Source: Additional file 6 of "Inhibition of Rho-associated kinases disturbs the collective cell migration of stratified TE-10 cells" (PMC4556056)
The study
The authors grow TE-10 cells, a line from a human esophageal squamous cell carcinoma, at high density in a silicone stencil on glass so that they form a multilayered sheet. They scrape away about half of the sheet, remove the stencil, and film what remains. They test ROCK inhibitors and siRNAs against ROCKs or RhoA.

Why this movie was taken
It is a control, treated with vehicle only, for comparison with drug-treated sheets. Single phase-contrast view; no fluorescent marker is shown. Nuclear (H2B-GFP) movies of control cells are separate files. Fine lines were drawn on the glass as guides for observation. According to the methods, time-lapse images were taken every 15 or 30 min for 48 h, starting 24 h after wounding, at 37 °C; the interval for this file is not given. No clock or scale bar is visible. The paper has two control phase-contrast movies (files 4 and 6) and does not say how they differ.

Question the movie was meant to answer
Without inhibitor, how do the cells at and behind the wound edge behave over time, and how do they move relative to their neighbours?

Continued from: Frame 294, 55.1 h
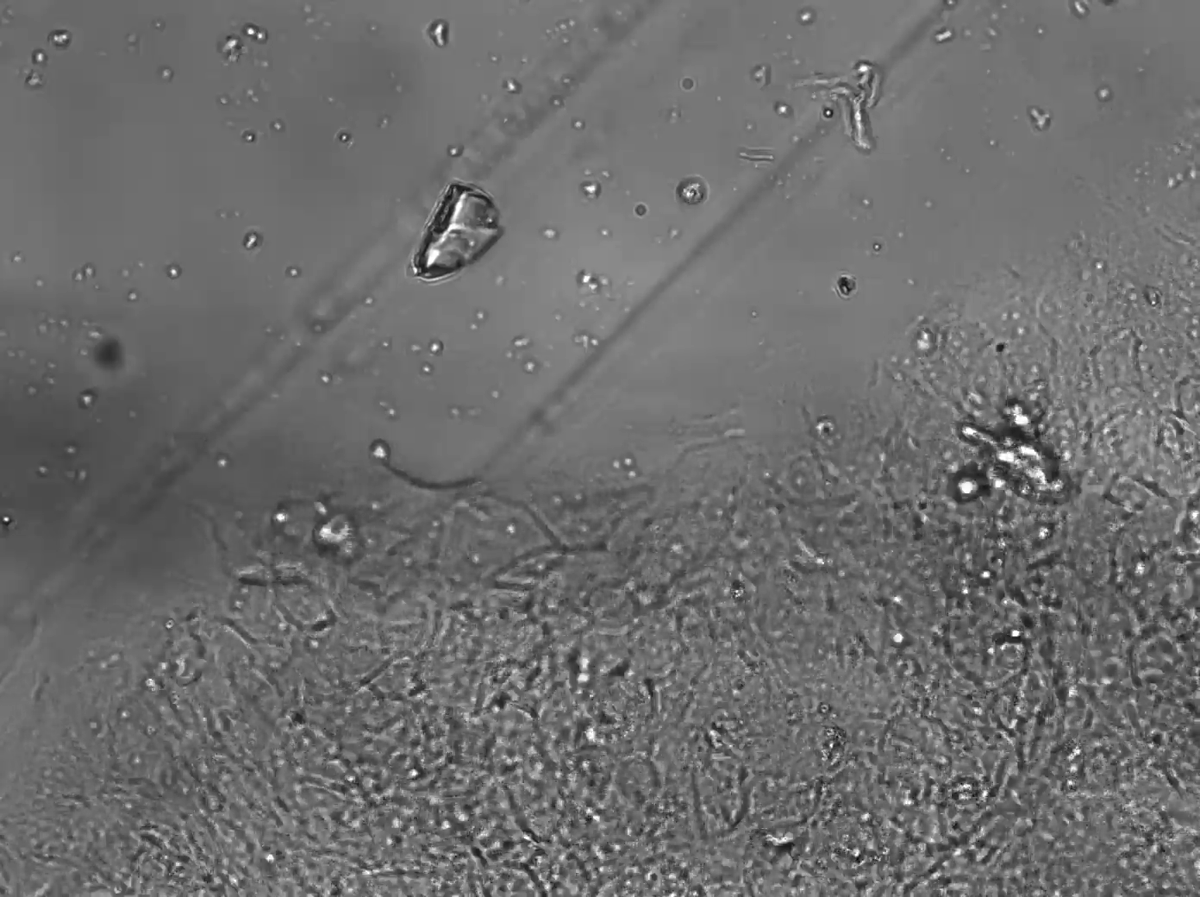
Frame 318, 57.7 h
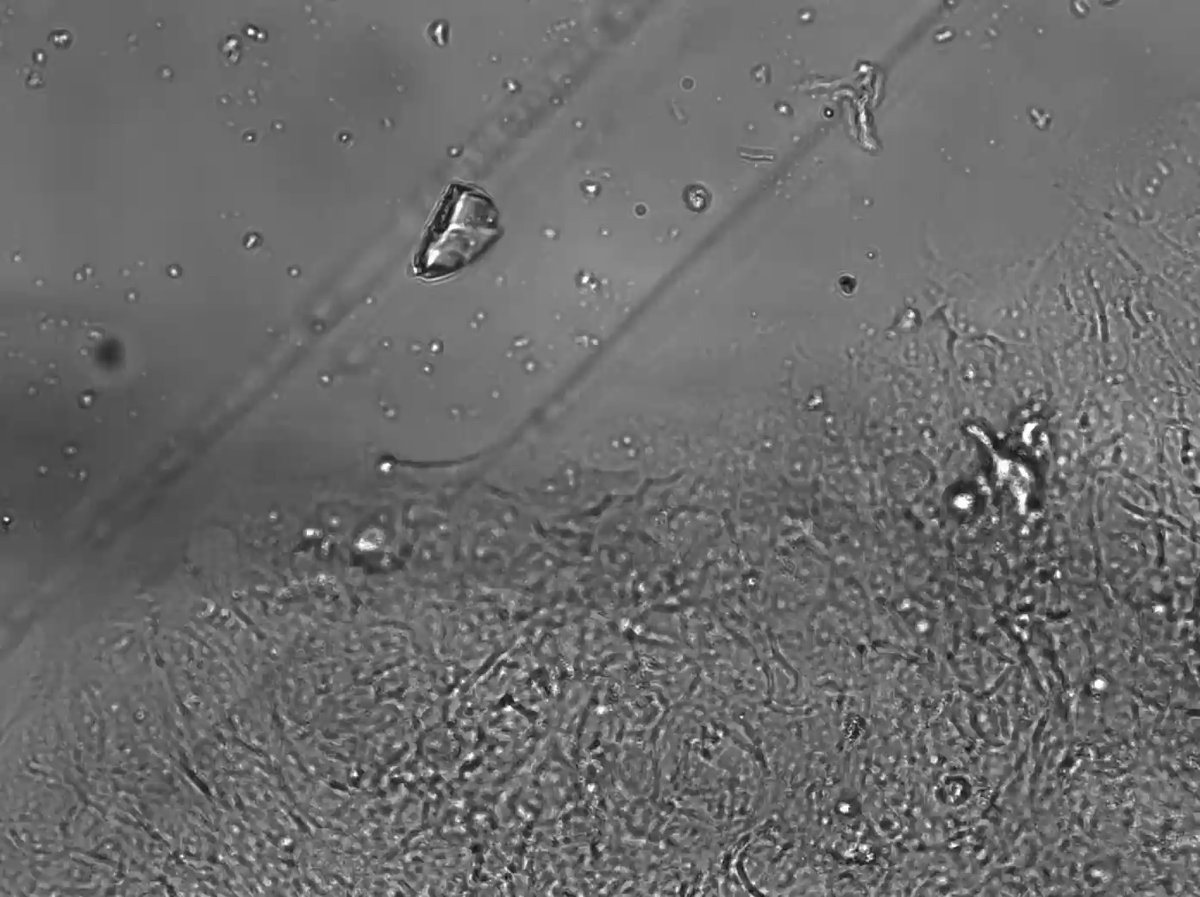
Cells at the dense end drive most of the advance, and the sheet moves ahead without breaking up. Thin leading edges reach well past their previous limit there, with a clear gain between 56.0 and 57.2 h. By 57.7 h many fine strands behind them point toward the glass, probably cells stretched between front-edge traction and their cadherin-linked followers. The central hook flattens into a straight thread along the margin while its tip stays put, as expected of a taut edge or retraction fibre as cells fill the bay behind it.

The lobed cluster no longer moves with the front: it draws into a forked shape and stays put or slips slightly back, while small bodies beside it shift forward. My picture of material simply carried by the sheet was too simple. Upper and lower cells may move unequally, or the loose material may be slipping and deforming.

Near the opposite flank, the paired bodies shrink to bright fragments, probably dying cells. Neighbour exchange is still unresolved.

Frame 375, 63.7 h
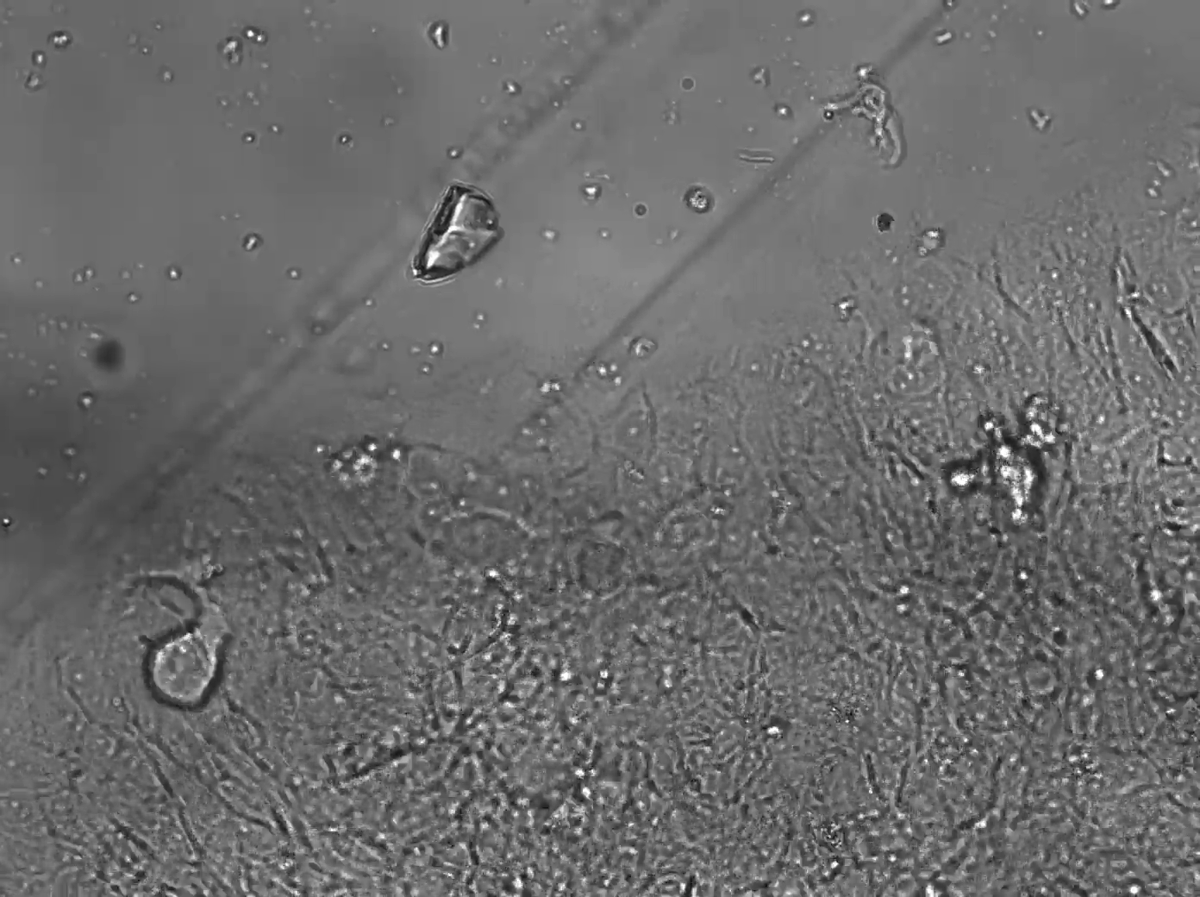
The centre now contributes most of the advance, while both ends also gain and the sheet stays joined. The taut thread bows past its bright tip at 58.6 h and is gone by 59.7 h. Thin lamellar edges then spread over the glass beyond it, especially from 60.7 h. Release of tension followed by Rac-driven protrusion is a plausible sequence.

Bright fragments behind this margin move steadily forward and nearly catch up with the old tip, which barely shifts and may be stuck to glass. In the matched H2B-GFP movie (Additional file 7) the leading nuclei here also advance, by about one nuclear diameter, so cells translocate and do not merely spread. The lobed cluster near the dense end changes shape without net advance, so transport is uneven, but this still does not show neighbour exchange.

A large smooth cell with a curved process stands out just behind the flank margin at 63.7 h, absent an hour earlier. Its chromatin is already condensed into a bright, three-armed figure in the nuclear movie, so it is rounding for mitosis while a last process still reaches toward the edge. Three arms suggest a spindle with an extra pole.

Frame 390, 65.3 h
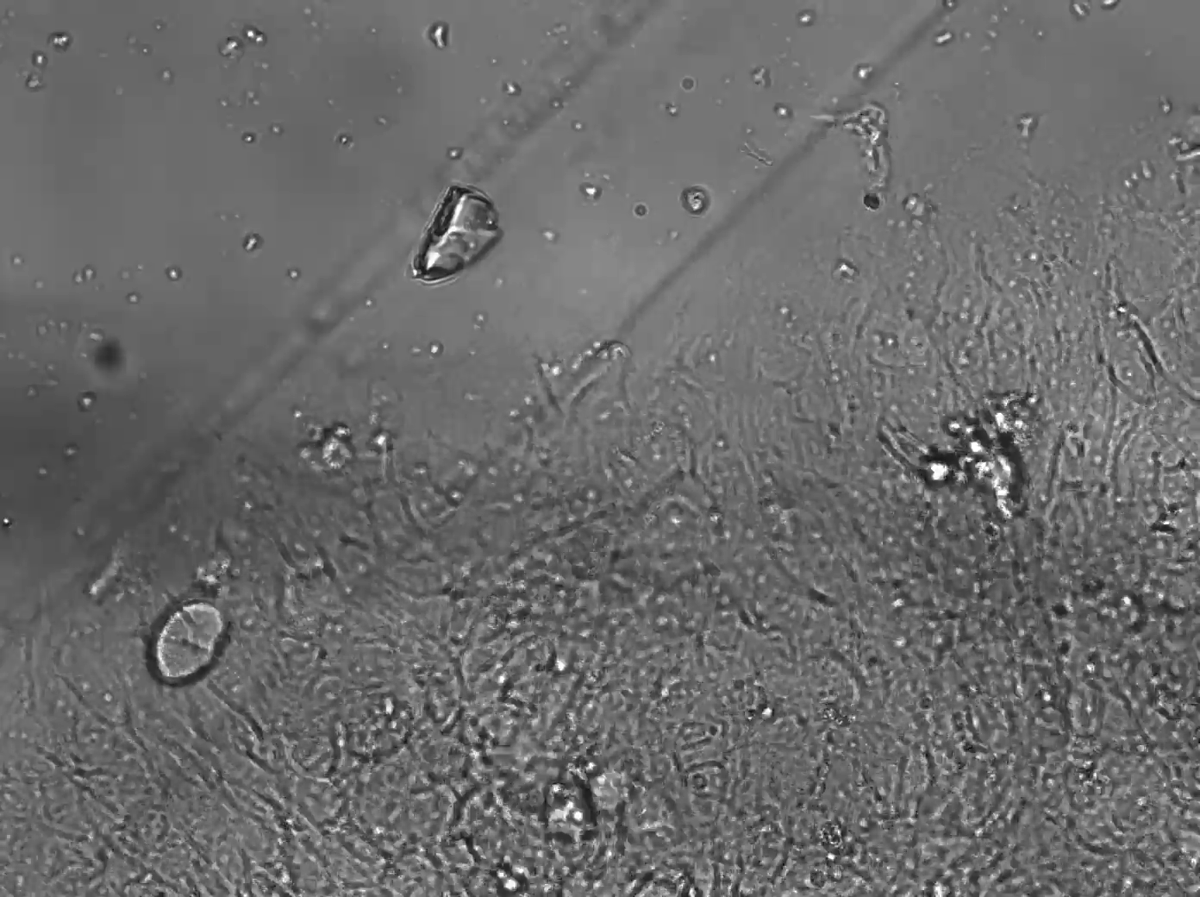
A cell just behind the margin of the flank away from the dense end is in mitosis, while the sheet around it stays joined. It loses its curved process by 64.2 h, draws in its remaining tail and is a smooth oval by 64.8 h, with a thin bar across its middle that persists at 65.3 h. In the matched H2B-GFP movie (Additional file 7) this bar coincides with the chromosomes, which change from a three-armed figure to a bent plate. Colon carcinoma cells often assemble multipolar spindles that coalesce to two poles before anaphase (PMC2719800); the same may be happening here. RhoA-ROCK cortical tension would normally drive the rounding as focal adhesions are dismantled. No furrow is visible.

The central margin gains ground, most noticeably by 64.8 h: thin edges and an elongated process now cover more of the guide line. The lobed cluster again reshapes with little advance.

Deep in the sheet, a strongly refractile, angular body emerges beside a paler one by 64.8 h, perhaps contracting or dying cells. A bright granule moves forward while a dark granular patch behind it holds position, but their layers are unknown, so neighbour exchange remains unresolved.

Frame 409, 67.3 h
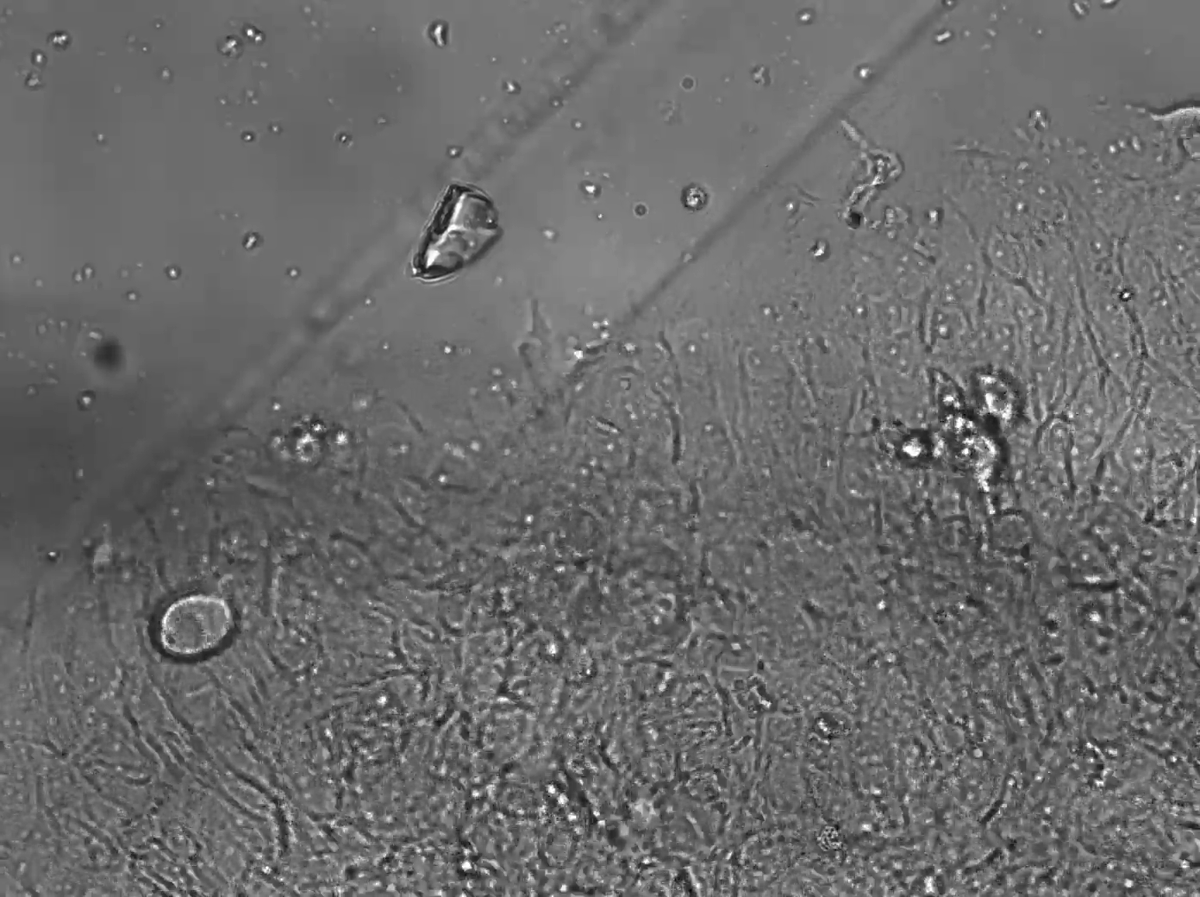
The front advances as one sheet while the rounded flank cell stays undivided, held for hours with its chromosomes condensed. Its bar lasts until 66.7 h, then fades as the oval turns and its long axis swings toward the margin's direction by 67.3 h. The matched H2B-GFP movie (Additional file 7) still shows one compact plate, which swings too and now lies across the cell's long axis, so the spindle has rotated and anaphase has not begun. A spindle-checkpoint delay while extra poles are gathered would explain the long arrest, but poles are not labelled.

At the dense end, thin cell outlines now surround the branched fragment that once lay on bare glass, and a thick curved edge appears beside it by 67.0–67.3 h, probably a folding or retracting lamella. At the centre, the elongated process breaks into fragments by 65.9 h, yet fresh thin edges extend around it.

The lobed cluster edges forward while deeper granular patches hold position. The deep angular body loses refractility by 65.9 h and its pale partner by 67.3 h; respreading or collapse both fit. Neighbour exchange remains unresolved.

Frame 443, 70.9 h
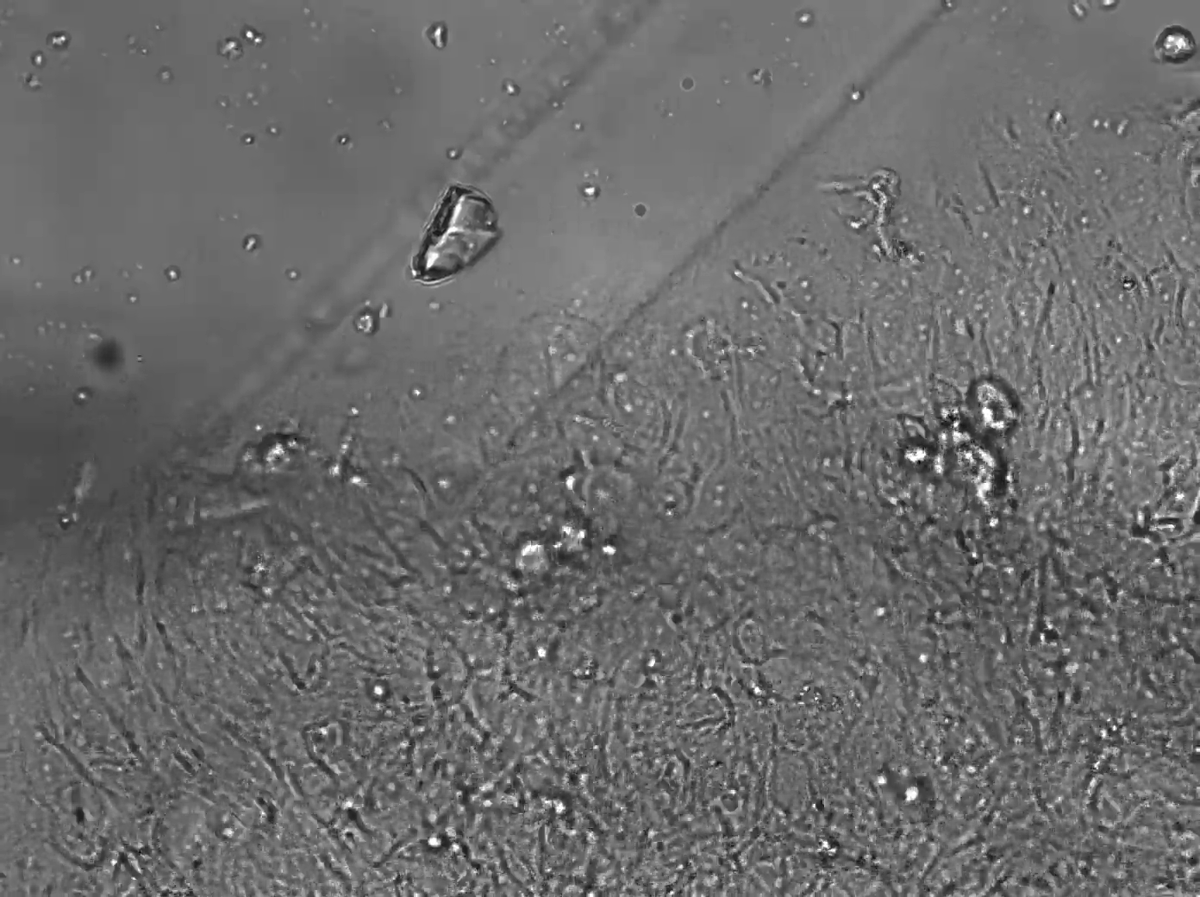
Cells at and near the front divide in quick succession, rounding and respreading while the sheet holds together. The flank oval splits into two angular, refractile bodies by 68.0 h, and all have flattened from view by 68.5 h. In the matched H2B-GFP movie (Additional file 7) its chromosomes part into two sets, so the early three-armed figure ended in a two-way division after more than four hours. The small bright piece beside them may be a bleb.

At the central margin, thin leading cells become compact and refractile at 68.0–68.5 h, flatten from 69.1 h, and have thin edges over the guide line again by 70.3–70.9 h. This is mitotic rounding and respreading, not a shared contraction of interphase cells: one holds a chromosome plate at 68.0 h and has two sets at 68.5 h, when its neighbour holds a plate that splits by 69.1 h. Cortical RhoA activity, switched on through Ect2, drives such rounding in other cells (PMC3763371). None migrates away alone.

Behind them, a granular body brightens by 69.8 h and becomes two unequal-looking bodies by 70.9 h. Its H2B plate, present since 68.0 h, separates into two sets at 70.4–70.9 h, so it divides. The lobed cluster makes no net advance, and neighbour exchange remains unresolved.

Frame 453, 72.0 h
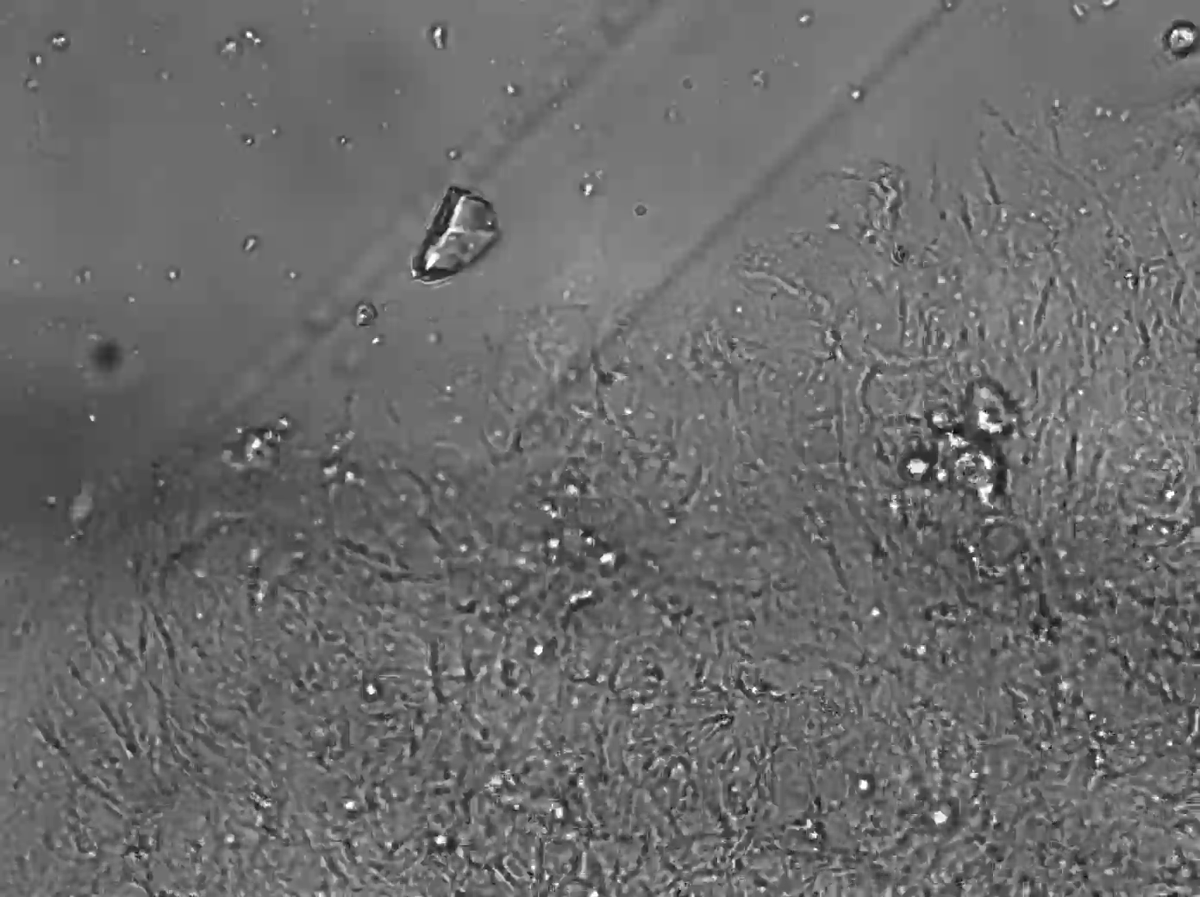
The sheet ends the recording still joined, its thin edges spreading slightly, with no cell seen migrating away alone. After no visible change until 71.2 h, a repeated exposure, leading cells at the centre show more thin edges on and just beyond the guide line by 71.5–72.0 h, and fine edges become clearer over the glass at the dense end. Rac-driven lamellae are the likely source, although altered image sharpness may exaggerate the gain.

The pair behind the central margin loses its pale, rounded outline, probably by respreading. In the matched H2B-GFP movie (Additional file 7) two chromatin masses remain there and dim toward interphase level, as daughter nuclei would; the scattered bright pieces left in phase contrast are probably loose debris. An angular refractile body at the dense end flattens or collapses by 71.5 h. The lobed cluster rounds into separate lobes without advancing, as dying or loosely attached cells might.

Deep in the sheet, two small bright bodies move steadily apart. Separating cells could carry them, but loose fragments could also drift, so cohesive advance is clear while neighbour exchange remains unresolved.

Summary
The TE-10 sheet closes on open glass as a connected, multilayered tissue. Thin lamellae, probably Rac- and Arp2/3-driven, extend the margin while the cells behind stay joined, presumably through cadherins. From 24 to 27 h the front mostly remodels, folding and re-spreading with little gain. Clear advance is seen by 31.1 h, and the leading nuclei nearly stop gaining after about 69 h. Progress is uneven: the dense end leads early and at 38–41 and 55–58 h, the centre at 58–64 h, but by the end both ends and the centre have each advanced about six nuclear diameters. Taut arcs form, slacken and vanish along the central margin, consistent with fluctuating actomyosin tension, though myosin was not imaged. Cells repeatedly round up, divide and respread at and near the front without opening lasting gaps; the matched H2B-GFP movie of this field (Additional file 7) confirms this at 26.5, 29.1, 48.4, 50.0 and 68.0–69.1 h. Other refractile cells or debris persist or fragment and some probably die. No cell is seen migrating away alone.

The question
Edge cells spread and advance cohesively, as comparing 24.0, 45.9, 57.7 and 72.0 h shows. Phase contrast alone cannot show how cells move relative to neighbours, but tracking nuclei in the matched movie helps. Over three-hour steps, nuclei within about one diameter of the front move forward about 0.1 nuclear diameter per hour, and those more than about four diameters behind only about 0.02. The front therefore draws ahead of the rear rather than the sheet gliding as a block. Neighbouring nuclei mostly stay near each other for 5 h, with median separation growing by about 15%, but this is not clearly better than chance at such slow speeds. Overlapping layers and lost tracks leave true neighbour exchange unresolved. A control alone cannot show what ROCK contributes.

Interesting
1. Cells divide within the advancing collective, even at its edge, and their rounding mimics retraction or death. At 68.0–69.1 h two adjacent leading cells round, split and respread. I am confident of these divisions, not of their role: they may supply cells or interrupt traction. A mitotic block with front tracking would test it.

2. The flank cell spends over four hours in mitosis, about 63–68 h; its chromosomes form three arms, then a plate, then two sets. This resembles the pole coalescence described in colon carcinoma cells (PMC2719800); the giant cell at 35–39 h probably divided into several parts instead. Confidence is moderate; labelled centrosomes and microtubules would test it.

3. Central edge tension seems to come and go: an arc tightens, its remnant thread at 57.7 h disappears by 59.7 h, and spreading follows. Local contraction could gate protrusion; confidence is low. Myosin and actin reporters with laser cutting would test it.

4. The front outpaces both deep nuclei and the persistent refractile cluster. Stretching of the sheet or sliding between layers could explain this; the cluster itself may be dead material on top. Mosaic nuclear labels and confocal time-lapse would distinguish them.

